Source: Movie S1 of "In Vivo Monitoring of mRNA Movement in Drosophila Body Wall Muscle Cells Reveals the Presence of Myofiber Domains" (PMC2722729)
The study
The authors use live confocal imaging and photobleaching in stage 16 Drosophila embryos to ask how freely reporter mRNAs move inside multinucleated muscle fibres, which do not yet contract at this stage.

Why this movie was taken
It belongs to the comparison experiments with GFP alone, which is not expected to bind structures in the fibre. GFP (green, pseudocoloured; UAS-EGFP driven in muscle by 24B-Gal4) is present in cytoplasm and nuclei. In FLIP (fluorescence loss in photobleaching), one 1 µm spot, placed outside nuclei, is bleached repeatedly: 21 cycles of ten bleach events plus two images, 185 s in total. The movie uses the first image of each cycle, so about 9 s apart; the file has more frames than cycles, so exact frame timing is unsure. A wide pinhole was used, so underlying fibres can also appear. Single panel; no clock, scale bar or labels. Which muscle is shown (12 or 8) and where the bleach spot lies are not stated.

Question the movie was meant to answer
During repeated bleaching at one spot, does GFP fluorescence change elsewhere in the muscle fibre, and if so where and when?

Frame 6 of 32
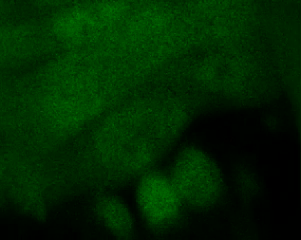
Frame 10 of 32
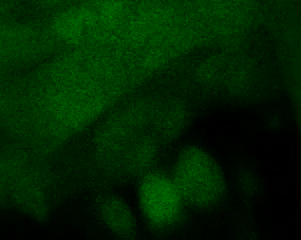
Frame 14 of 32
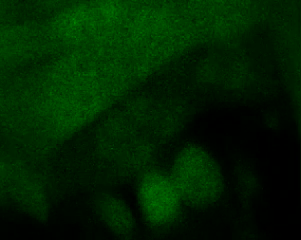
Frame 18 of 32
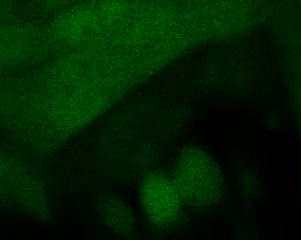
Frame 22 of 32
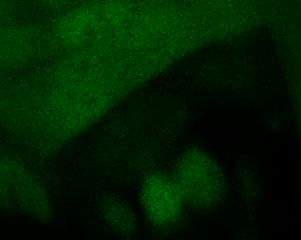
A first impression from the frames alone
Rounded patches empty with a lag and are unmasked as possible nuclei by the draining cytoplasm. Seen: GFP looks almost uniform at the start. As the cytoplasm darkens, rounded regions stand out from about frame 4, are clearest around frames 6-14, then fade without ever regaining signal. The contrast between patch and cytoplasm first grows and later shrinks. Known: nuclear pores slow but do not block a protein of GFP's size. Inference: steady light from an unbleached fibre below should leave a constant excess, so the shrinking excess fits a slowly exchanging compartment. If so, nuclear export, not cytoplasmic diffusion, sets the late tail of the loss. A fibre beneath that is also being bleached could still mimic this.

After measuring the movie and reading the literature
Muscle nuclei lose GFP later than surrounding cytoplasm
In the one fly muscle fibre filmed, draining GFP by repeated bleaching at one spot left two patches, at about the positions expected for its nuclear clusters, that emptied later than the cytoplasm, as the authors themselves report.

The movie has no nuclear marker, no z-stack and no companion movie, so the identity of the patches and the cause of their lag cannot be tested directly. What follows is one fibre with two patches.

A muscle fibre of the Drosophila embryo is one cell with many nuclei. Free GFP fills cytoplasm and nuclei, so bleaching one cytoplasmic spot repeatedly should drain the cytoplasm first if the nuclear envelope slows the protein. The first reader saw rounded patches that lag and suspected nuclei.

The lag is real. Among 21 distinct images, loss starts at the lower left end of the fibre and moves right. Half-loss comes at cycle 4.8 in cytoplasm there, 9.2 in the first patch, 6.8 in cytoplasm beyond it, 10.0 in the second patch and 7.1 just beneath it. Allowing for distance, 34 of 34 patch tiles empty later than the trend of 19 tiles outside, although the tiles were hand-drawn and are not independent. Some measurements weaken the description: the first patch is already brighter in frame 1, the excess rises and then falls in three of four comparisons, and cytoplasm at the far end is as late as the first patch.

The patches are probably nuclear clusters. They lie near where Hoechst marks two clusters in other muscle 12 fibres and where electron micrographs show two nuclear groups. A constant glow from below fits worse than slow exchange in five of five comparisons. A second fibre beneath, bleached on its own schedule, is harder to dismiss: exchange fits clearly better in three of five comparisons, nearly ties in one and loses in one. The authors report that such fibres were present and sometimes bleached.

That nuclear export sets the late tail is not shown. Late rates are alike in patches and cytoplasm, and the fitted exchange time runs from 14 to 107 s with the choice of reference.

The source paper already says it: cytoplasm was depleted first, citing this movie, and nuclei later by exchange. The movie's title names both compartments, and Figure 3D3 has arrows on nuclei that kept GFP. All its figures were opened; none plots nuclear loss over time. Delayed nuclear loss of GFP, attributed to nuclear pores, is also described in cultured cells (PMC3557157) and modelled (PMC5780497). Only the timing in one fibre is added, so interest is low.

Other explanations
1. Underlying fibre also being bleached, more slowly. For: pinhole 3.1 Airy; the authors say underlying fibres contribute and are sometimes bleached; it fits better in 1 of 5 pairings and nearly ties in another. Against: it must mimic two compact patches near the nuclear-cluster positions, and fits clearly worse in 3 of 5. As main cause about 0.15; as partial contributor likely.
2. Steady unbleached light from below. For: final fraction 0.22 in patch tiles against 0.17 outside. Against: excess falls two- to several-fold from its peak; worse model in 5 of 5. As main cause under 0.02.
3. Distance from the bleach spot. For: a real left-to-right gradient; far end as late as A. Against: non-monotonic order and 34 of 34 patch tiles later than the distance line. Under 0.02.
4. Thicker centre, display curve or drift. For: A is brighter from the start; lag correlates weakly with starting brightness over all tiles (rho 0.28, p 0.03). Against: outside the patches it does not (rho 0.13, p 0.6); B and left cytoplasm start equal (56 and 55) yet halve at 10.0 and 4.8; drift has no effect. Under 0.02.

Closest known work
Nearest: PMC2722729 itself (opened, passages and all figures): same movie and claim; it lacks time curves.
PMC3557157 (opened, passages): eGFP FLIP in McA cells, nuclear loss delayed and attributed to nuclear-pore transport; same phenomenon, cultured cells.
PMC5780497 (opened, passages): GFP FLIP modelled with a semipermeable nuclear membrane; same mechanism, different cell, full spatial model.
PMC2843706 (search opening only): EGFP-LC3 nuclear dynamics.
Left as new: only the timing in this one fibre.

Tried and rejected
Pure distance gradient (rejected by half-loss order and tiles); constant underlying light (rejected, 5 of 5 pairings); duplicated frames (removed); drift (no effect). An underlying fibre with its own loss curve was fitted and could not be rejected in 2 of 5 pairings. Borrowing a Hoechst image failed: Fig. 2D and 2E appear to be other embryos. No reliable exchange rate could be estimated (14-107 s).

